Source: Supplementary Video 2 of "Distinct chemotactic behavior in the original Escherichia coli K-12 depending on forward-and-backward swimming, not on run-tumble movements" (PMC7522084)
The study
The authors compare the swimming motility, flagellar filaments and flagellar motors of two Escherichia coli K-12 strains: ATCC10798, one of the original K-12 clones, and W3110, a K-12 derivative used as the wild type for chemotaxis. They use phase-contrast and fluorescence microscopy, electron microscopy and genetics.

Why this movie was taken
It is part of the side-by-side description of swimming in liquid, made so that filaments can be seen along with moving cells. Left panel, ATCC10798; right panel, W3110 (both labelled in the frames). Cells were treated with biotin-NHS-ester and then Cy3-conjugated streptavidin to label the flagellar filaments; the Cy3 signal is shown in white on black. Conventional (not TIRF) fluorescence microscope, room temperature, so cells can move in and out of focus. The printed clock runs from 0.0 to 14.9, taken to be seconds (the unit is not printed), over 300 frames, or about 0.05 s per frame. Scale bar 20 µm.

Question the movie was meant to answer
How do cells of each strain move and change direction in liquid, and how are their labelled filaments arranged as they do so?

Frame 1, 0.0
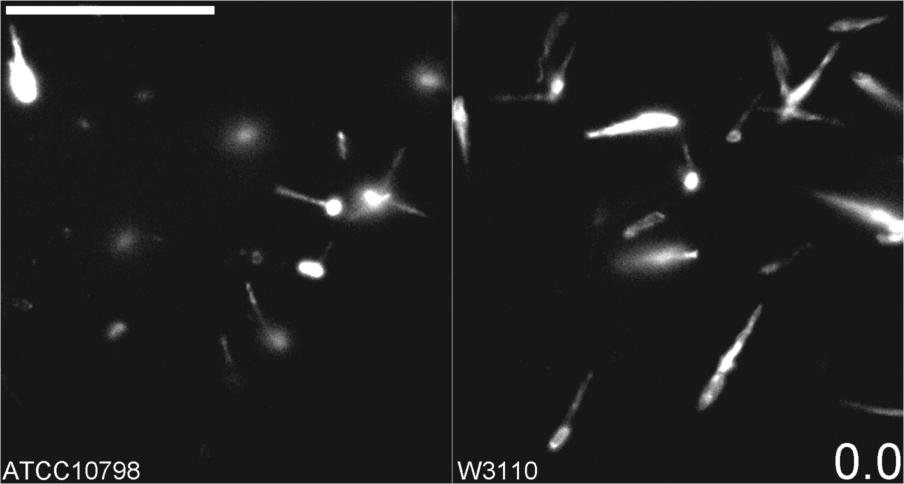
Each E. coli cell swims by turning several helical flagellin filaments, each driven through a flexible hook by a rotary motor that ion flow powers in the cell envelope. From other work, runs use a normal left-handed filament form that pushes the cell when turned counterclockwise; when phosphorylated CheY switches motors to clockwise, filaments leave the bundle and can turn into a right-handed curly form, and the cell tumbles [PMC3605589]. A right-handed filament would reverse the rule, pulling when turned counterclockwise. The experiment asks whether ATCC10798 and W3110 differ in filament number, bundling and turning. Biotin-NHS reacts with exposed amines, so Cy3 marks cell bodies as well as filaments.

In W3110, many cells carry one tapered tail several micrometres long at one end, the arrangement expected of a bundle behind a running cell. Two star shapes near the top have arms in several directions, which could be tumbling cells or several cells crossing. In ATCC10798, fewer cells are in focus; several have a single thin tail, probably one or few filaments, and one bright cell has three arms pointing apart. Others show no clear filament, but defocus or weak labelling could hide it. A single frame cannot show rotation or swimming, so these states remain inferences from shape.

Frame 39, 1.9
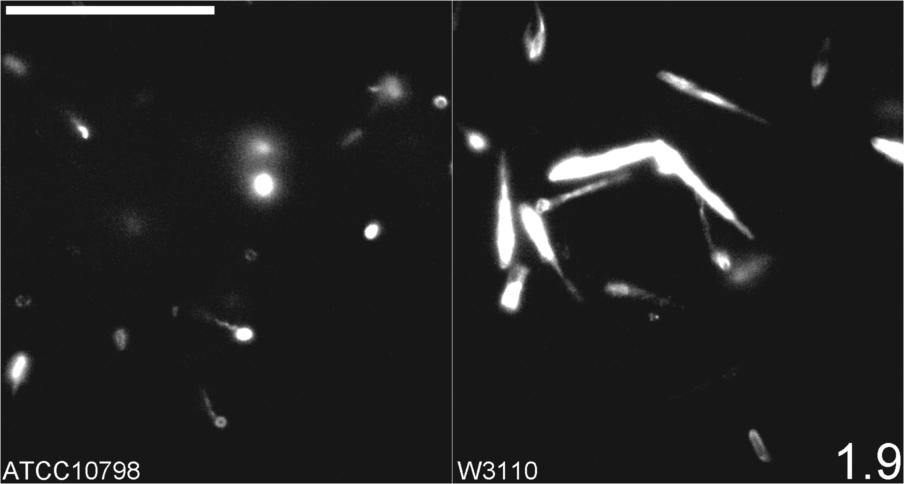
In W3110, the star shapes of 0.0 come apart into crossing cells, so neither is a tumble. The bright cell at the centre of one runs straight out of it: the upward arm leaves upward and the sideways arm slides off sideways by about 0.3, each moving as its own cell. The bright cell then travels roughly 19 µm by 1.9 (near 12 µm/s), body first with its tail behind, and a dimmer neighbour with a thin tail runs alongside at about 10 µm/s. The bent shape at 1.9 is again two cells overlapping, not one bending.

ATCC10798 cells move far less. The cell with a long single tail shifts about 7 µm (under 4 µm/s) toward its tail, so the filament seems to pull it; a many-armed cell leaves in the opposite direction, so one shared flow is unlikely. At 0.2 that filament shows waves about 1.0 µm apart, too tight for the normal run form, which measures about 2.2 µm in companion close-up movies of W3110. Those movies show ATCC10798 filaments coiled in the opposite hand, hence right-handed, so counterclockwise rotation would pull and clockwise would push. The bright corner cell fans several filaments while barely advancing.

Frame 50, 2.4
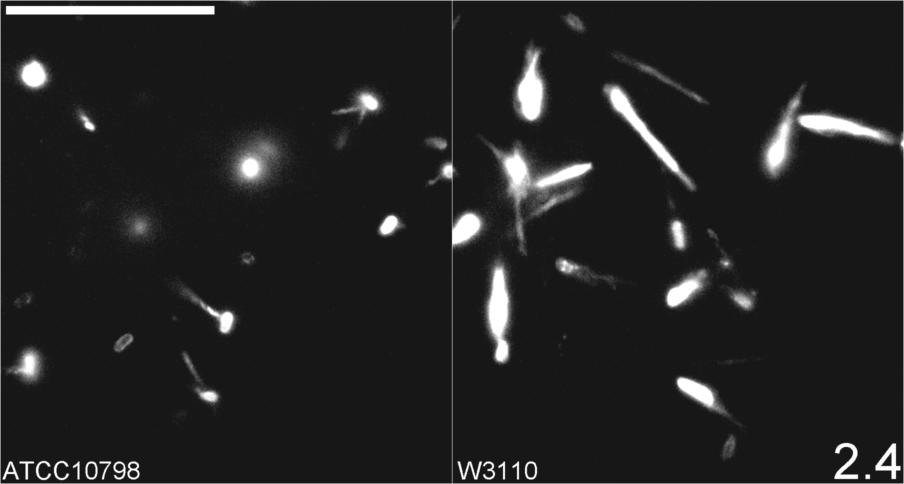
W3110 cells keep running in unrelated directions: several travel about 6–8 µm in 0.5 s (roughly 11–16 µm/s), body first with the bundle trailing. The two overlapping cells part, confirming the earlier reading. Two others run head-on into the same spot, so the star of filaments at 2.4 belongs to at least two cells and should not be read as one tumble. Beside them, a dim tail widens into what look like separate strands, perhaps a loosening bundle, though overlap obscures its cell body.

ATCC10798 cells stay slower. Two lower cells each move 2–2.5 µm (about 4–5 µm/s) toward their single tails, while nearby tailless cells hardly shift. This weakens local drift and favours a filament pulling its body, as counterclockwise rotation of a right-handed filament would, although the tailless cells could be stuck. Both bodies also swing out of line with their tails, as a flexible hook would permit. A cell near the upper right sharpens to show a discrete filament and moves about 2.7 µm toward the side on which it points. The corner cell, now round with no clear filament, gains about 2 µm.

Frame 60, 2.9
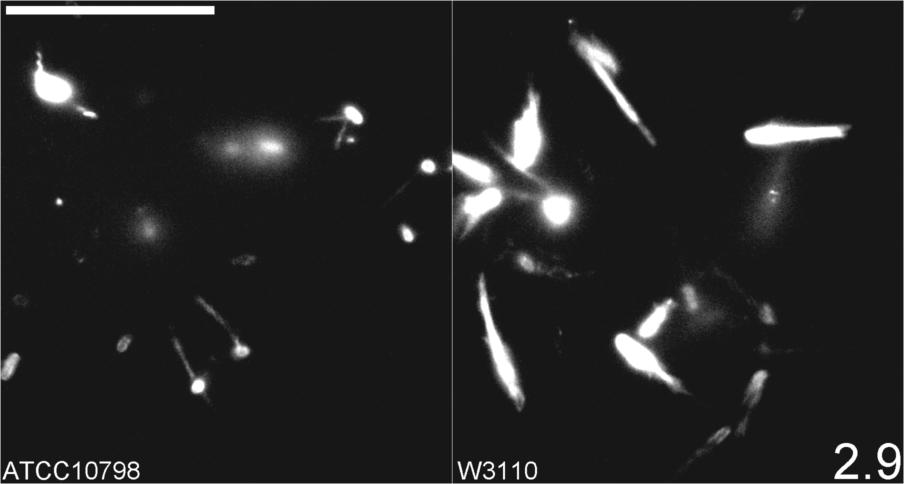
In ATCC10798, one of the two lower cells reverses gear. Having moved toward its tail earlier, its body now leads steadily away from it, about 3 µm in 0.5 s, and the tail follows. Its neighbour instead creeps about 1.5 µm toward its own tail, and a tailless cell beside them stays put, so a shared flow is unlikely. A single motor that switched direction would explain this: a right-handed filament would pull when turned counterclockwise and push when turned clockwise, though rotation is not resolved. The upper-right cell holds two filaments well apart and moves about 2 µm toward the side on which both point, so two filaments that are not bundled may still pull together.

W3110 bundles keep pushing: most cells run body first at roughly 9–13 µm/s, some curving gently rather than tumbling. The star tightens into a V of two tails meeting at a rounded, probably end-on or defocused body. That could be two overlapping cells or one with a split bundle.

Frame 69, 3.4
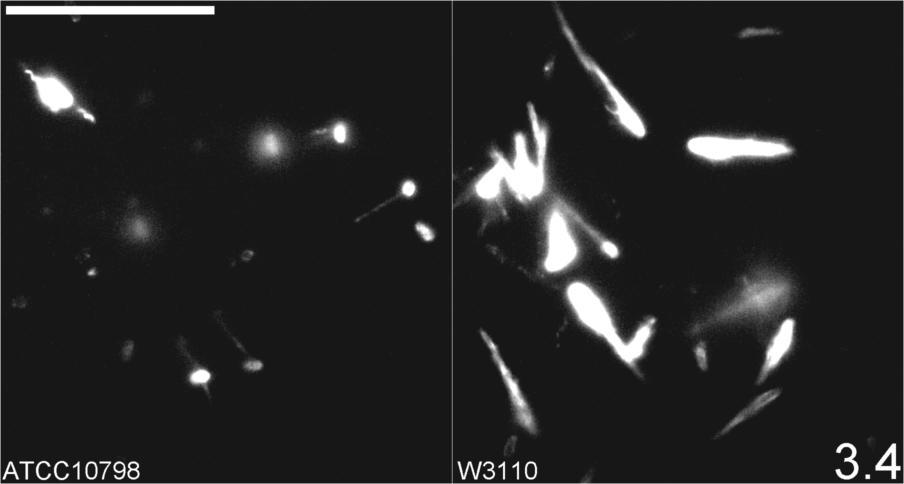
In W3110, the V of tails at 2.9 resolves into two cells, not one with a split bundle: a small body with its own thin tail emerges from behind the bright wedge-shaped cell. W3110 bundles keep driving runs, with two bright cells covering about 6–7 µm in 0.5 s (11–14 µm/s), body first. The upper cell seems to swap ends, but parallel outlines at 2.9 suggest two cells passing rather than a reversal.

ATCC10798 filaments still move their cells slowly. A cell near its right edge travels about 3 µm steadily toward its single tail while a tailless neighbour drifts nearly 2 µm the other way, again consistent with a filament pulling. The lower cell that reversed still leads with its body, slower now (about 4 µm/s). Its partner, with a short second filament opposite the long tail, barely moves. The bright corner cell also stays put, with one thin filament that swings from upright to slanting; the bright spot opposite it is a separate object, seen apart from the cell before, so opposed thrusts need not explain the stall.

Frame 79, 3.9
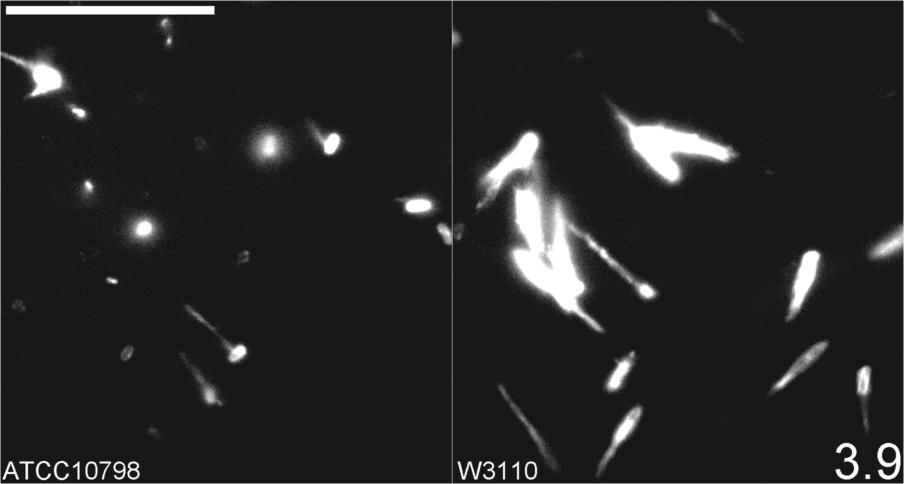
In ATCC10798, the lower cell that reversed appears to reverse again. It pauses until about 3.5, then moves roughly 2 µm back toward its single long tail, which now leads. Its partner moves about 2 µm the opposite way, body first, so shared flow cannot explain both. The partner briefly shows several short filaments around its body before one tail dominates, hinting that a loose set gathers enough to push. A motor switching from pushing back to pulling fits the first cell; for a right-handed filament that means clockwise to counterclockwise, though rotation is unseen. The cell near the right edge stops moving toward its tail and shifts away, but a tailless neighbour drifts likewise, so this is not clear evidence of switching.

W3110 bundles sustain runs even where cells cross: two bright cells overlap near 3.7, yet both keep their headings at about 11–12 µm/s. The splayed cluster separates into oppositely moving cells, so part of its spread came from overlap. The small cell's tail now looks beaded, with waves about 2.1–2.6 µm apart, as expected of a normal-form filament or bundle seen side-on.

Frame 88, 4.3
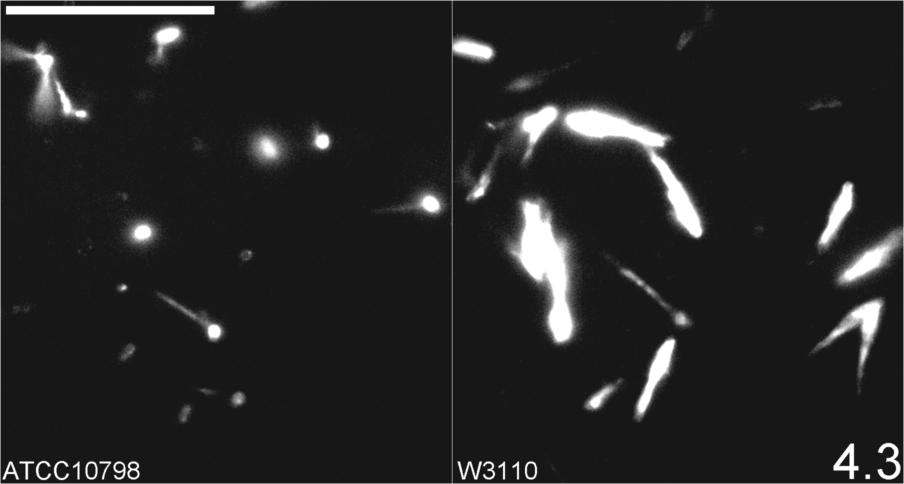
In ATCC10798, the cell that reversed at about 3.5 now commits to tail-first swimming, moving about 3 µm (near 7 µm/s) with its long single tail straight and leading. Its partner travels about 2.4 µm the opposite way, body first, and a tailless cell between their paths stays put. This strengthens the earlier reading: one filament pulls the first cell while another pushes the second, so their motors are probably turning in opposite senses. Another cell with no visible filaments moves about 3.5 µm, so missing tails need not mean missing flagella. The corner cell holds filaments in separate directions and gains under 2 µm; one that looked straight at 4.1 becomes a blurred cone, perhaps sweeping around its hook, or leaving focus.

W3110 bundles keep pushing bodies forward. The crossed pair separates at about 13–14 µm/s, each cell trailing its own intact tail. A new V near the right edge forms as two running cells meet, so it is not a tumble.

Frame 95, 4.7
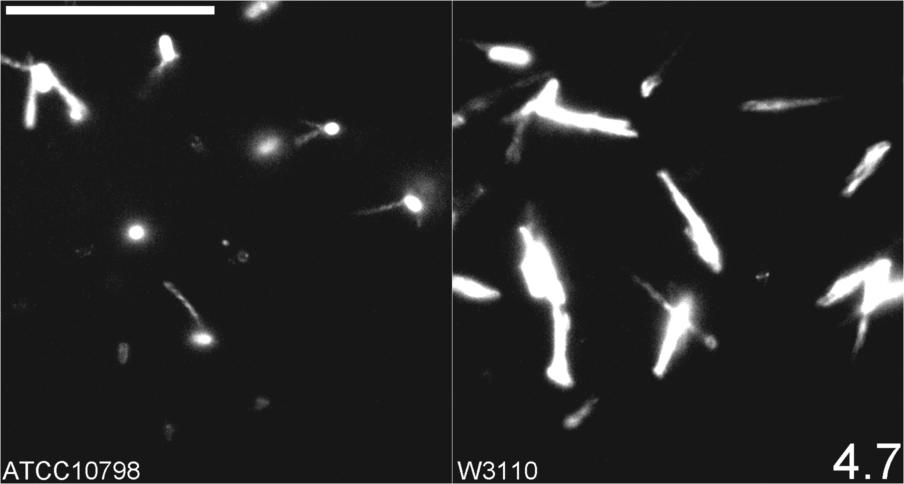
In ATCC10798, the cell that was swimming toward its long tail stalls at about 4.5 and pivots. Its tail turns by about 25° and bows while its body swings the other way, with almost no net travel. Its motor has probably slowed or begun to switch, letting hook and filament flex, though Brownian turning could contribute. Near the right edge, another cell creeps steadily about 1.6 µm (4 µm/s) toward its tail, faster than tailless neighbours drift, so its filament is probably pulling again. A third, nearly bare at 4.3, now shows two diverging filaments, so defocus had hidden them. The corner cell's blurred cone condenses into a sharp, straight arm, favouring a sweeping filament, though a focus shift remains possible.

W3110 bundles keep pushing at roughly 8–13 µm/s. The small thin-tailed cell and a bright one form a cross but hold their headings, so this is overlap. In the bright tandem pair, side strands disappear as the leader pulls ahead; the follower may be gathering loose filaments.

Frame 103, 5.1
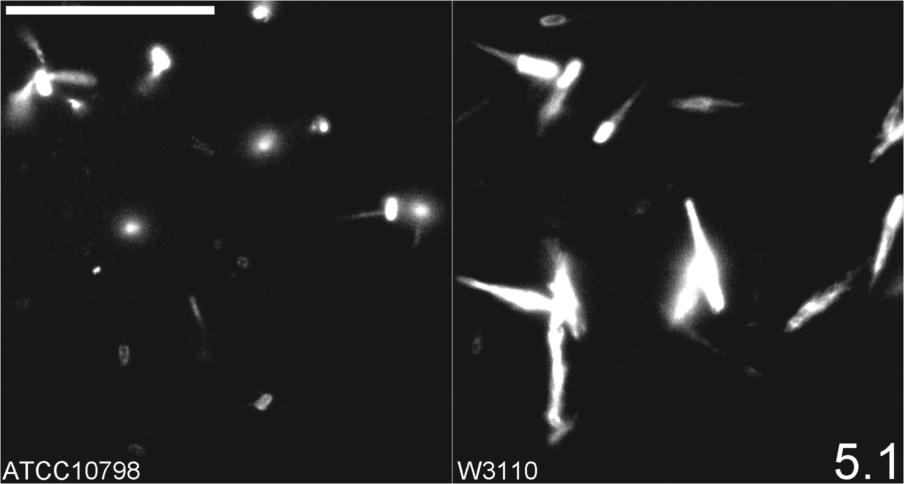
In ATCC10798, the corner cell's filaments swing independently while its body gains less than 1 µm. One arm rotates about 50° one way while the other two swing the opposite way, so this is not the whole cell turning. Flexible hooks would allow it, and the uncoordinated thrusts cannot start a run. Near the right edge, a cell moves about 2 µm toward its tail (5 µm/s) while its body turns almost perpendicular to it, favouring a pulling filament on a bent hook. The haze beside it resolves into a second cell with its own short filament. The cell without visible filaments that was moving at 4.3 now swims back along almost the opposite direction, about 3.5 µm (9 µm/s), so reversal is not confined to cells whose filament can be seen. The stalled lower cell's body vanishes while its tail stays visible, probably because it tilts out of focus.

W3110 bundles keep pushing. One cell runs about 6 µm body first (near 15 µm/s), tail trailing cleanly. The right-edge V separates, confirming a crossing, while new Y and T shapes form as other running cells meet. One bright cell disappears tail last, consistent with swimming out of focus.

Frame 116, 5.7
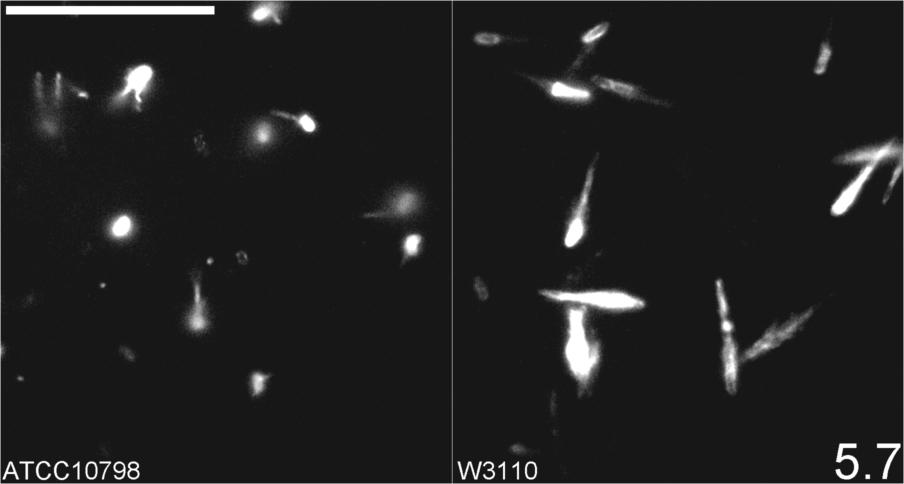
In ATCC10798, the corner cell changes from a three-armed star to two thin filaments lying side by side, about 2 µm apart. They shrink to a short upright line near 5.4, then lengthen as a blurred body appears below, suggesting the cell rolled through the focal plane and its filaments swung together without merging into a bundle. A neighbour drifts about 2 µm toward its filaments, which end as two diverging strands. Near the right edge, the hazy cell sharpens and moves about 3.5 µm toward its short tail (6 µm/s), probably pulled. The cell that had been creeping toward its tail now shifts about 1.5 µm away while defocusing, so a switch is possible. The lower cell's body reappears by 5.5, supporting the tilt reading.

W3110 bundles keep pushing: runs reach 13–17 µm/s, body first. The Y and T separate cleanly, confirming crossings. One bright cell still shows side strands, perhaps a loosened bundle or another overlapping cell.

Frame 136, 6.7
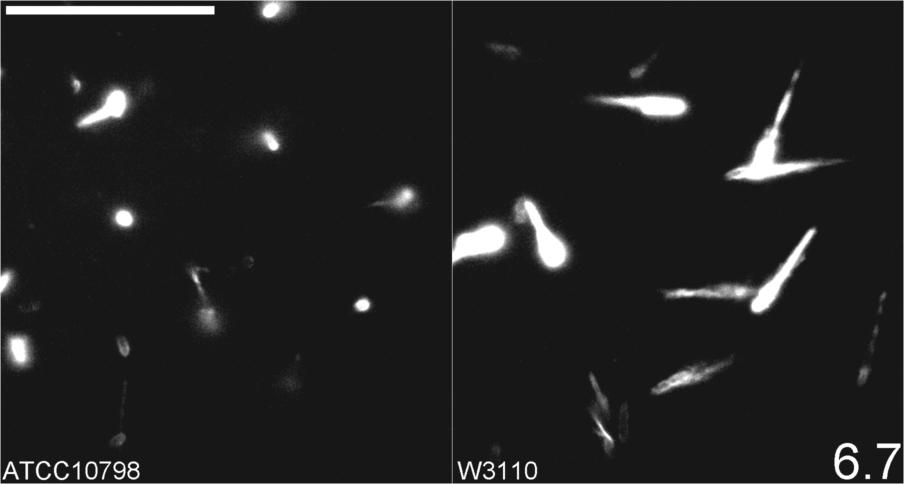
In ATCC10798, the lower cell appears to reverse yet again. It swims about 2 µm toward its single tail until about 6.1–6.2, then retreats a similar distance, body first, with the tail following. A motor switching from pulling to pushing fits, though its body also defocuses, so tilting may contribute. The once-hazy cell from near the right edge makes this strain's steadiest trip so far, about 7 µm in 1 s along a smooth arc. It heads where its short tail points, and a faint stub of filament still leads the body at 6.2–6.6, so pulling remains likely although most of the filament is hidden. The bright upper cell's two strands give way to one thick tail, as if filaments gathered, yet it shifts only about 3 µm, toward that tail.

W3110 bundles sustain body-first runs of roughly 9–12 µm/s, and new T shapes are crossings. A round cell elongates and reveals a trailing tail as its in-plane motion speeds up, consistent with running obliquely, then levelling into the focal plane. The cell with side strands advances about 8 µm while they separate, suggesting a loosened bundle can still propel, unless a second cell overlaps.

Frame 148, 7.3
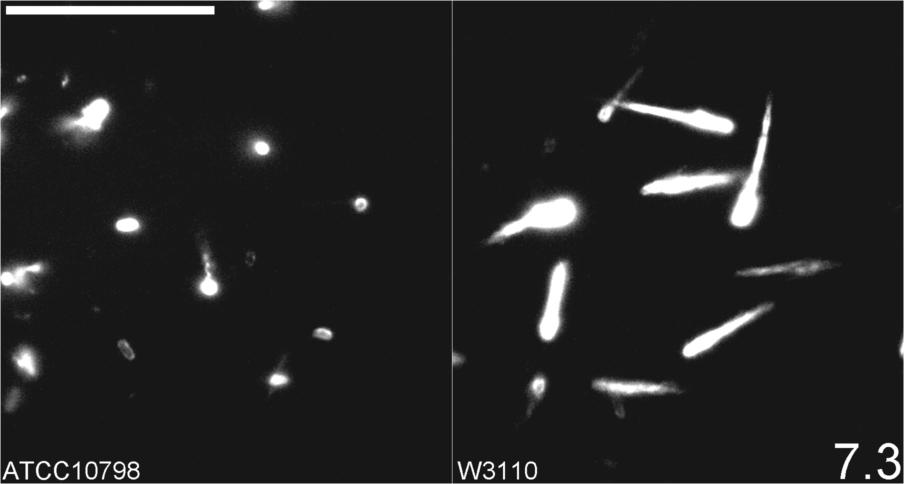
In W3110, bundles stay gathered while paths bend, so these cells are curving rather than tumbling. Three cells turn clockwise, the same way, by about 20–35° in 0.6 s, while running body first at roughly 9–12 µm/s with intact tails. Other work shows such clockwise curving when a counter-rotating body and bundle swim near a solid surface [PMC4438609]; glass nearby is probable here, although rotational diffusion could add to it. One dimmer cell's strands spread, then narrow, without stopping its run, though overlap obscures part of this.

In ATCC10798, two cells swim toward their tails. The central cell advances about 3 µm (5 µm/s) as its blurred body sharpens; the right-hand one covers about 4 µm, its short tail leading until at least 7.1. A bare neighbour hardly shifts, so pulling by the filament remains the likeliest explanation. The bright upper cell's thick tail breaks into wavy strands while it moves only about 2 µm, so the gathering noted at 6.7 was brief or only apparent.

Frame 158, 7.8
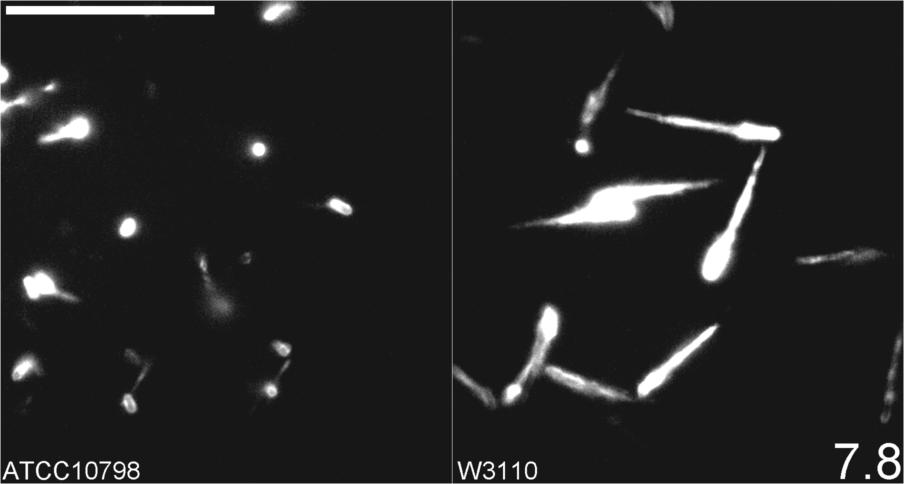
In ATCC10798, filaments again seem to pull their bodies. The right-hand cell moves about 2 µm toward its thin tail (4 µm/s) while its rod-shaped body lies nearly crosswise to the filament, before swinging diagonal. That favours a pulling filament on a bent hook, or a body rolling against it. The cell that set out from the right edge covers about 4 µm (8 µm/s) with its body wobbling, and at 7.6 its faint filament is briefly visible ahead of it, so it too is probably pulled. The bright upper cell gains about 2–3 µm toward its tail, while a bare central cell stays put. The middle cell, earlier swimming toward its tail, shifts about 2 µm away as its body blurs, so reversal and tilting both fit.

W3110 cells keep running body first at 9–12 µm/s. Two meet head-on, forming a spindle with a tail at each end; another pair passes, so neither shape is a split bundle. Two runners bend about 10° in opposite directions, weakening the earlier suggestion of shared surface steering; rotational diffusion could suffice.

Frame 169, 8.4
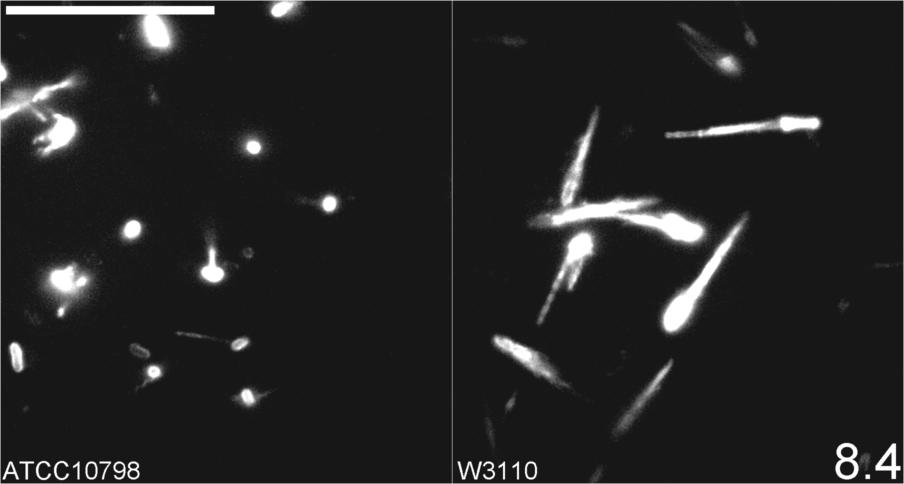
In ATCC10798, tail-first swimming shows clearly: the cell that set out from the right edge travels about 4 µm (near 7 µm/s) behind a long, straight filament, now in full view from about 8.1. Its two neighbours move in other directions, so flow does not explain it. The central cell retraces its earlier shift: after a pause it moves about 2.5 µm toward its tail as its body sharpens, fitting a return to pulling, though tilt may contribute. The right-hand cell gains only about 1 µm while its body flips between end-on and crosswise, probably wobbling against its filament's torque. Two bright left-hand cells trade single tails for several short or curled strands and move under 2.5 µm, as in a tumble without a run.

In W3110, one cell now lies clear of overlap and shows a short strand splitting from its main tail while it runs at about 13 µm/s. This supports the guess that a partly loosened bundle still propels. The head-on pair passes intact, and runners curve both ways, again weakening shared surface steering.

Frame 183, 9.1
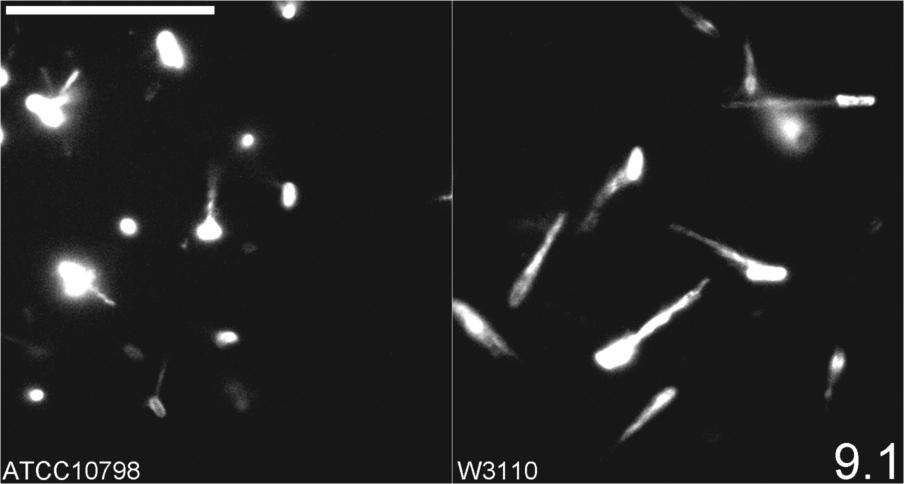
W3110 runs continue while bodies wobble against their bundles. The bright central runner covers about 9 µm in 0.7 s (13 µm/s), its body tilting steep, then diagonal, then crosswise, as its tail stays straight. A body tilted off the bundle axis should counter-rotate and wobble in this way. The cell with the side strand draws it into one narrow tail by about 8.8 without slowing (near 14 µm/s); the tail then looks loose again, so bundle tightness can fluctuate during a run. One runner blurs as it passes behind or in front of another, presumably leaving focus.

In ATCC10798, the central cell goes about 4 µm (6 µm/s) tail-first beside a bare cell that stays put, extending the probable pulling. The cell with the long leading filament advances about 2.4 µm until 8.8, then backs up about 1 µm as its body pivots and the filament fades, fitting a switch from pulling to pushing, or a tilt. A lower neighbour also leaves its filament behind, moving some 3–4 µm body first until about 9.0. The left-hand cell's several strands resolve into one straight filament, yet it barely moves.

